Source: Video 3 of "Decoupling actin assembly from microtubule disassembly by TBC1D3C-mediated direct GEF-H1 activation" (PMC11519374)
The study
The authors use human U2OS cells carrying a doxycycline-inducible TBC1D3C gene, a hominoid-specific protein, and test what its expression does to actin filaments, microtubules and GEF-H1, a RhoA exchange factor known to bind microtubules.

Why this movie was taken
It is one of four live-imaging movies (actin, GEF-H1, microtubules, merge) made after adding doxycycline. Cells were labelled with SiR-actin (shown red), GFP-GEF-H1 (green) and mCherry-tubulin (magenta). This file shows one green channel. Its caption says microtubules, but green is the paper's colour for GEF-H1, so it is unsure which of the two is shown. DeltaVision microscope, 60x oil objective, deconvolved maximum projections. The methods give one image every 30 min for 16 h; the printed clock reads 0 min in the first usable frame and 720 min in the last. The scale bar carries no length; the related figure states 20 µm, but this may not apply here.

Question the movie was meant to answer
Does the distribution or organisation of the labelled protein change over the hours after TBC1D3C induction, and if so, how and when?

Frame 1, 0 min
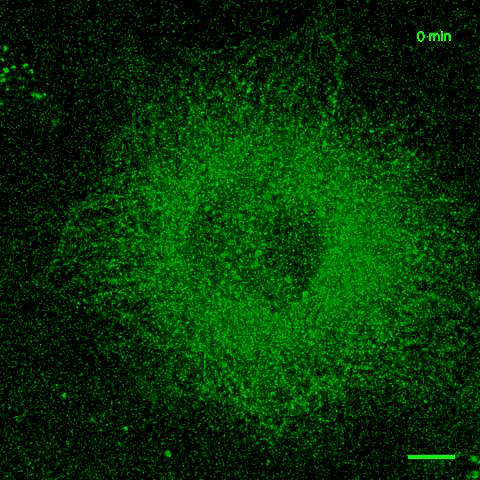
The cell is a well-spread human U2OS cell. It has a microtubule array that supports its shape and transport, and an actin cortex and stress fibres that pull on its adhesions. GEF-H1 couples the two: in other work, microtubule-bound GEF-H1 is inactive, and its release lets it activate RhoA, promoting actomyosin contractility [PMC7399486]. Doxycycline switches on TBC1D3C, and the experiment asks whether this hominoid protein disturbs that coupling. Transcription and translation take time, so the cell probably holds little TBC1D3C at clock 0, though the exact delay after doxycycline is not given.

The labelled protein is GFP-GEF-H1: the same pattern is the GEF-H1 signal of the merged recording, and tubulin is a separate channel with far crisper filaments. GEF-H1 is spread through the cytoplasm, densest around the nucleus, where the cell is thickest, and thinning toward a flat margin. The nucleus largely excludes it; the speckle over it may be cytoplasm above or below, merged by the projection. Short, faint streaks run roughly outward, as GEF-H1 riding on microtubules would, over a diffuse pool that is probably soluble. One margin already bows inward to a pointed corner, as membrane does when cortical actomyosin pulls between adhesions. The cell shows no retraction or rounding.

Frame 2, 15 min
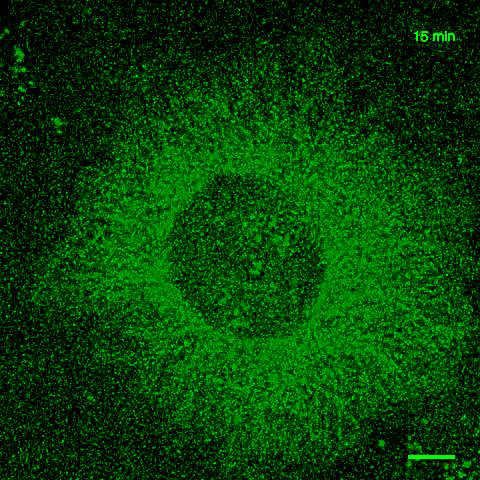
The cell keeps GEF-H1 out of its nucleus, and that exclusion is now plain: a large, smooth-edged nucleus sits inside a dense collar of labelled cytoplasm, most clearly along the flank where its border was blurred at clock 0. Fifteen minutes is short for newly made TBC1D3C to build up and act, although the time since doxycycline is not given. The focus more likely changed, because the bowed margin and its corner fade from view just as the nuclear border sharpens. The wider dark area is therefore not evidence of nuclear swelling.

The remaining speckle over the nucleus still fits cytoplasm above or below it. The cell stays broadly spread, without rounding or retraction that would suggest a surge of RhoA-driven contraction. Fine streaks now point outward on every side of the nucleus, more clearly than at clock 0, as they would if part of the GEF-H1 still lies along a radial microtubule array.

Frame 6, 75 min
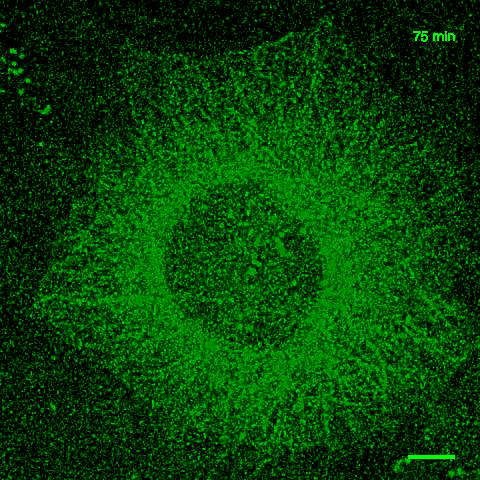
The cell holds a tensed-looking margin: the thin, labelled edge that bows inward to a pointed corner, seen at clock 0 and lost in haze at 15 min, is sharp again at 60-75 min. A shift of focus toward the substrate probably revealed it, so it is not evidence that the lamella has newly spread or that RhoA activity has risen. Such arcs, drawn between adhesions by cortical actomyosin, are also common in ordinary U2OS cells, and the cell has not retracted.

The dense collar is narrower on one flank, while streaks run through the thinner cytoplasm toward the margin and its corners. They fit GEF-H1 bound to microtubules, and the tubulin channel of the same cell shows a radial array at this shape, so the cell shows no clear loss of the filament-like pattern. Over the nucleus lie a rod and small clumps. The 60 and 75 min images repeat one exposure, so their fixed positions there are not evidence of persistence; they may be cytoplasm in nuclear-envelope folds.

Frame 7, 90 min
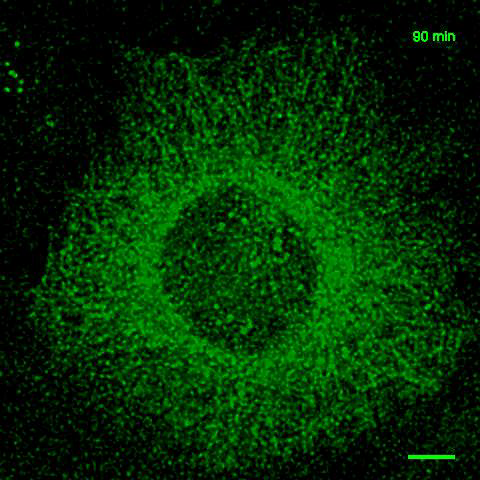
The cell keeps its overall organisation: a large nucleus of unchanged size still excludes GEF-H1, and the surrounding collar remains its densest zone. The collar stands out more, especially as a compact patch beside one nuclear flank that was already dense at 75 min. That patch probably marks thick, microtubule-rich cytoplasm near the centrosome, since the tubulin channel of the same cell is also densest on this flank. Grain coarsens in the empty background too, so the beaded cytoplasm is not evidence that GEF-H1 has clustered.

The bowed edge persists, but the pointed corner at one end has blurred while the corner at its other end now shows. The cell therefore keeps this arc anchored rather than withdrawing it. On an adjacent side, a concave margin runs into a corner that has held its place, suggesting adhesion there persists. Outward streaks remain, clearest in the lamella behind the bowed edge, and the rod over the nucleus is now a stubbier clump near the same spot, still compatible with cytoplasm in an envelope fold. No clear response to TBC1D3C is apparent yet.

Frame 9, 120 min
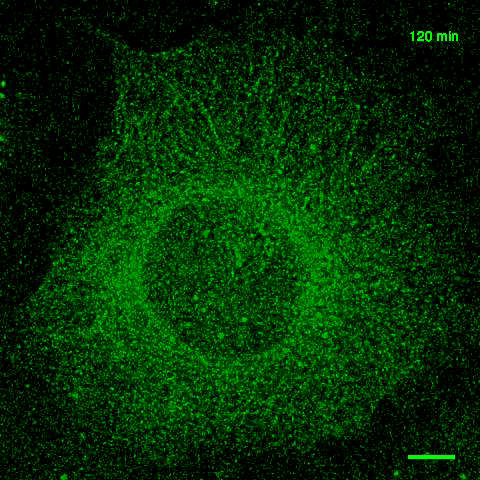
The cell holds a taut margin between anchored corners, as a cortex under actomyosin tension would. The bowed edge is sharper by clock 105 min, and at 120 min a fine tail continues past the corner that emerged at 90 min, perhaps a retraction fibre or thin protrusion. The edge has been in place since the start, so this is steady anchorage rather than a new contraction.

In the flat lamella behind that corner, longer thin filaments now stand out, one running obliquely toward the nucleus. They fit GEF-H1 still bound to microtubules. Outward streaks have faded on the two flanks away from this lamella, but microtubules in the tubulin channel also lose their radial course there at the matching shape, so this does not show GEF-H1 release. Meanwhile the collar fades and its border with the nucleus blurs. Sharper lamella with softer nucleus suggests focus nearer the substrate, so this is not evidence of nuclear entry either. The nucleus and nearby debris shift together, which suggests stage drift rather than migration. No clear TBC1D3C response has appeared.

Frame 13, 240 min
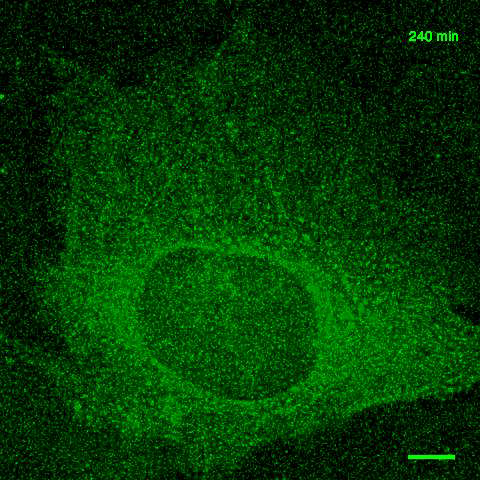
The cell is now reshaping, from a broad, rounded spread toward a more angular, polarised form. The margin on the side opposite the bowed edge draws in from 150 min, forms a corner by 180-210 min, then becomes a long concave arc. Next to it, the cytoplasm beside the nucleus rounds into a front by 210 min and by 240 min is a broad protrusion that leaves the field. Rac-driven actin assembly probably pushes that front while actomyosin tightens the arc between adhesions. U2OS cells also polarise spontaneously, and no uninduced cell is shown.

The nucleus lengthens roughly toward the future protrusion by 180 min, before the front advances, reaching a length about 1.13 times its width at 210-240 min. It also moves farther than the debris beside the cell, so stage drift alone no longer accounts for its motion.

GEF-H1 changes its arrangement here. Its outward filaments in the upper lamella, still aligned at 210 min, are gone by 240 min, leaving a diffuse fill. In the tubulin image whose cell shape matches 240 min, microtubules still run outward through that lamella. GEF-H1 release from intact microtubules would fit, though noise could hide weak binding. From 150 min the nuclear region is also dark by a smaller margin, from soluble GEF-H1 over or inside the nucleus, or out-of-focus haze.

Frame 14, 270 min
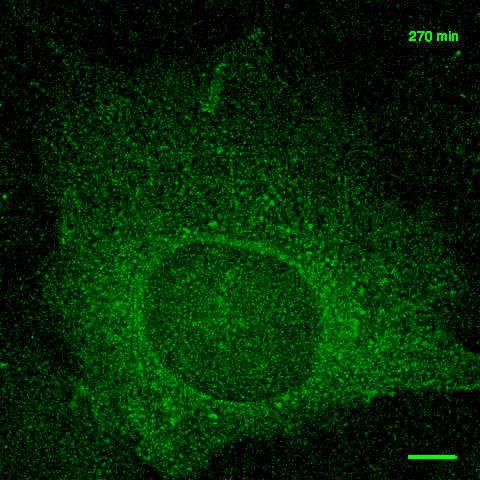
The cell is consolidating its polarised shape, and the broad protrusion is tapering into a narrower arm. Its two margins converge where it leaves the field, one straightening into a thin labelled edge, as cortical actomyosin would do when pulling between firm adhesions. The concave arc below the nucleus also deepens and now ends in a distinct lobe, so the cell has drawn in between two anchored extensions. RhoA-driven contraction would explain this, but so would ordinary shape change in a migrating U2OS cell.

The nucleus barely moves, looks slightly rounder and still excludes GEF-H1 partly. The protrusion, evenly filled at 240 min, is dimmer and more mottled, with small clumps around the nucleus and a patch on the flank facing the arm. Background haze falls too, so thinning cytoplasm or focus could explain this without new clustering. Near the opposite margin, a short thick band appears, perhaps a ruffle or membrane fold. The outward filaments lost by 240 min do not return to the lamella, even though the background is cleaner, so haze alone is a less likely reason for their loss.

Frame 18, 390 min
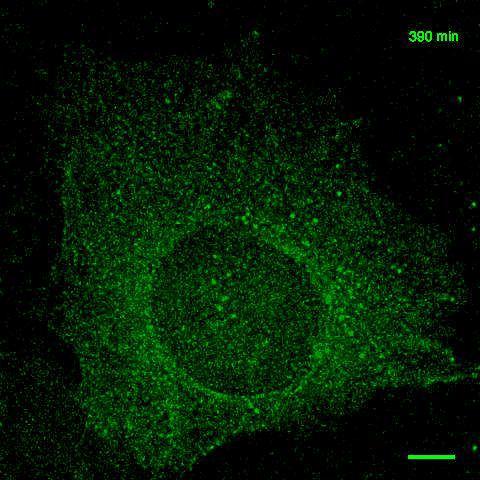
The cell stops extending and settles into an angular shape, with margins pulled between anchored corners. By 300 min its arm has largely drawn back, leaving a thin strand along one edge that persists to 390 min, probably held by a remaining adhesion. The opposite flank straightens into a fine labelled edge, and a new corner sharpens by 360-390 min on the side of the arm. The actin channel shows a neighbouring cell arriving at this corner when the cell reaches a similar shape, so contact may help set the margin there. Cortical actomyosin probably tightens these edges, but the protrusion at 240 min did not lead to sustained migration.

The nucleus keeps its size, becomes rounder as the arm withdraws, and still partly excludes GEF-H1. Small round puncta, present since 270-300 min, stand around and over the nucleus. They could be vesicles or GEF-H1 clusters, though similar spots lie outside the cell. The collar looks patchier at 390 min than at 360 min, but these images repeat one exposure with different display contrast, so GEF-H1 has not dispersed between them. Outward filaments stay absent from the lamella, so the change seen by 240 min persists.

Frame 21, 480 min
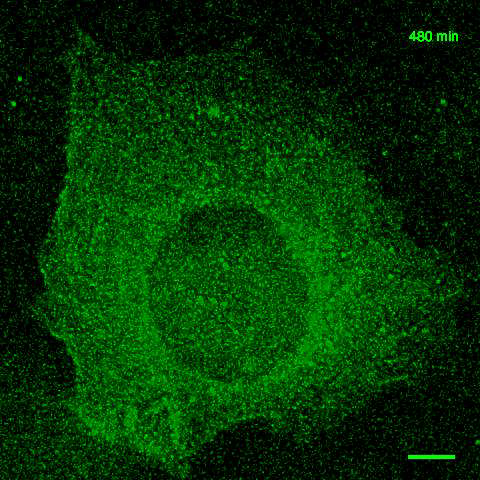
The cell releases its last hold on the withdrawn arm and redistributes its anchorage. The thin strand and short spikes along that flank are clear at 420 min, but by 450 min the long strand is gone, leaving only a stub at 480 min, as when an adhesion gives way under actomyosin tension. Meanwhile, a pointed corner sharpens on the opposite side from 450 min, joined by a long, taut edge, and the margin below it bulges outward. In the lower lobe, which lies against a neighbouring cell in the actin channel, thick labelled bands appear from 420 min, probably ruffles or folded membrane. Retraction is therefore local rather than a collapse.

The nucleus keeps its projected area, but its slight long axis swings away from the lost arm as it moves back toward the upper lamella, as if the pull on it had changed direction. It still partly excludes GEF-H1. Its collar becomes broader and denser, perhaps because cytoplasm thickens as the arm withdraws, but background also rises by 480 min, so GEF-H1 accumulation is unproven. Several puncta persist to 450 min, favouring real structures, then blur. No filament network returns, and an effect of TBC1D3C cannot be separated from ordinary remodelling.

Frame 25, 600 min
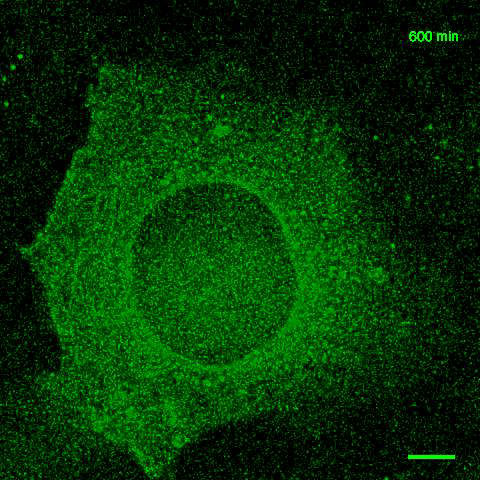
The cell is drawing in the lamella beyond the nucleus, on the side away from the lower lobe, while keeping its other anchors, so contraction is again local. The long corner shortens slowly to 570 min, then clearly by 600 min, and the gap between the nucleus and a labelled patch in that cytoplasm falls by about 40% between 480 and 600 min. The margin moves in and the nucleus moves outward to meet it. Actomyosin pulling against weakening adhesions would explain the margin. A spike sharpens on the adjacent flank by 600 min, while the lower lobe narrows to a point and its bands break into clumps, perhaps membrane folds reorganising.

The nucleus keeps its size and still partly excludes GEF-H1, and from 570 min it gains a crisp, labelled rim. The far lamella, jagged-edged at 510-540 min, fades at the same time, so focus probably rose toward the nuclear midplane; neither perinuclear recruitment nor full retraction there is established. Faint curved streaks lie between the nucleus and the spiked flank at 600 min. They run around the nucleus rather than outward, so they could be GEF-H1 on curved microtubules or along actin arcs. They do not restore the early radial pattern, but complete loss of filament binding is unproven.

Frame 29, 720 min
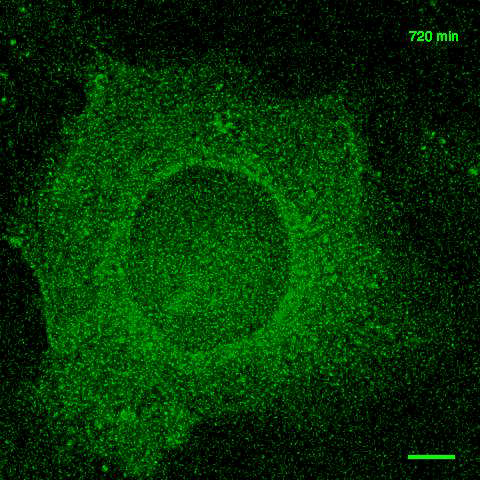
The cell switches from pulling in one flank to spreading there. The margin that was straight and taut down to the spike at 600 min is unchanged at 630 min, which repeats the same exposure. By 660 min a thick labelled band lines its upper part, perhaps a ruffle or fold, while cytoplasm fills in beside the spike. By 720 min the margin bows outward into a soft-edged lamella. Local Rac-driven actin assembly probably overtakes actomyosin tension, which still seems to hold the concave edge below the spike. The lower lobe also blunts and widens, so the earlier retraction did not spread.

On the far side, a corner and edge are visible from 660 min, suggesting that lamella was largely out of focus at 600 min or has since respread.

The nucleus continues its slow return toward the upper lamella, and it still excludes GEF-H1 only partly. The collar persists, with short streaks on one flank at 720 min, but the outward filament pattern of the first hours has not come back. Over the printed 12 h the cell remodels repeatedly, and its GEF-H1 stays more diffuse than at the start. Without an uninduced control, that lasting change cannot be attributed to TBC1D3C from this cell alone.

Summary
A U2OS cell's shape reflects a balance between actin-driven protrusion, actomyosin pull on adhesions, and microtubules. In other work, microtubule-bound GEF-H1 is inactive, and its release activates RhoA and contractility [PMC7399486]. The labelled protein here is GFP-GEF-H1, as its match to the merged recording shows. It stays mainly cytoplasmic, densest around the nucleus.

Through about 120 min the cell is broadly spread, with GEF-H1 streaks radiating outward and a bowed margin held between anchored corners from the start. From 150 to 240 min it draws in one margin and extends a broad arm, while its nucleus lengthens toward that side. The arm narrows by 270 min, has largely withdrawn by 300 min, and its last strand is gone by 450 min. The nucleus then moves slowly back. The cell becomes angular, with taut edges between anchored corners. One side draws in by 600 min, and a flank respreads by 720 min. Local actomyosin tension and Rac-driven protrusion probably produce these reversals, but neither was measured. The cell neither rounds up nor collapses.

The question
Yes, GEF-H1 changes its arrangement. Streaks point outward on all sides at 15-75 min, remain in the upper lamella to 210 min, and are lost there by 240 min, with no lasting return. From 150 min the nuclear region is also less dark, rising from about 0.6-0.7 of the collar's signal to 0.8-0.9. In the tubulin channel, microtubules still run outward through the same lamella in the image that matches the 240 min shape. GEF-H1 therefore probably leaves microtubules that remain in place. Stronger contraction does not obviously follow: in the actin channel, thick early bundles give way to short spots.

The limits are real. Noise and focus vary, and faint curved streaks appear at 600 min. Several time points repeat one exposure (15-45, 60-75, 300-330, 360-390, 510-540, 600-630 and 660-690 min), and the channels reach the same shapes at different printed times, so timing is approximate. With one cell and no uninduced control, the cause cannot be assigned to TBC1D3C from this movie.

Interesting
1. The nucleus lengthens by 180 min, before the arm extends, then becomes rounder as the arm withdraws. Cytoskeletal pull may deform it reversibly. I am fairly confident of the small shape change, less so of the cause. Imaging a nuclear marker with actin, with and without myosin inhibition, would test it.

2. GEF-H1 loses its filament pattern while microtubules persist and thick actin bundles decline. In other work, released GEF-H1 still needs the scaffold BNIP-2 to activate RhoA [PMC7399486], so release may not be enough for contraction here. Confidence is moderate for the pattern and low for the mechanism. Simultaneous GEF-H1, tubulin and RhoA-biosensor imaging in induced and uninduced cells would test it.

3. Thick labelled bands form in the lower lobe from 420 min, where the cell meets a neighbour, and break into clumps by 600 min. They could mark GEF-H1 at ruffles or contacts, or simply folded, thicker cytoplasm. Confidence is low. Comparing GFP-GEF-H1 with a soluble volume marker and SiR-actin would separate these.

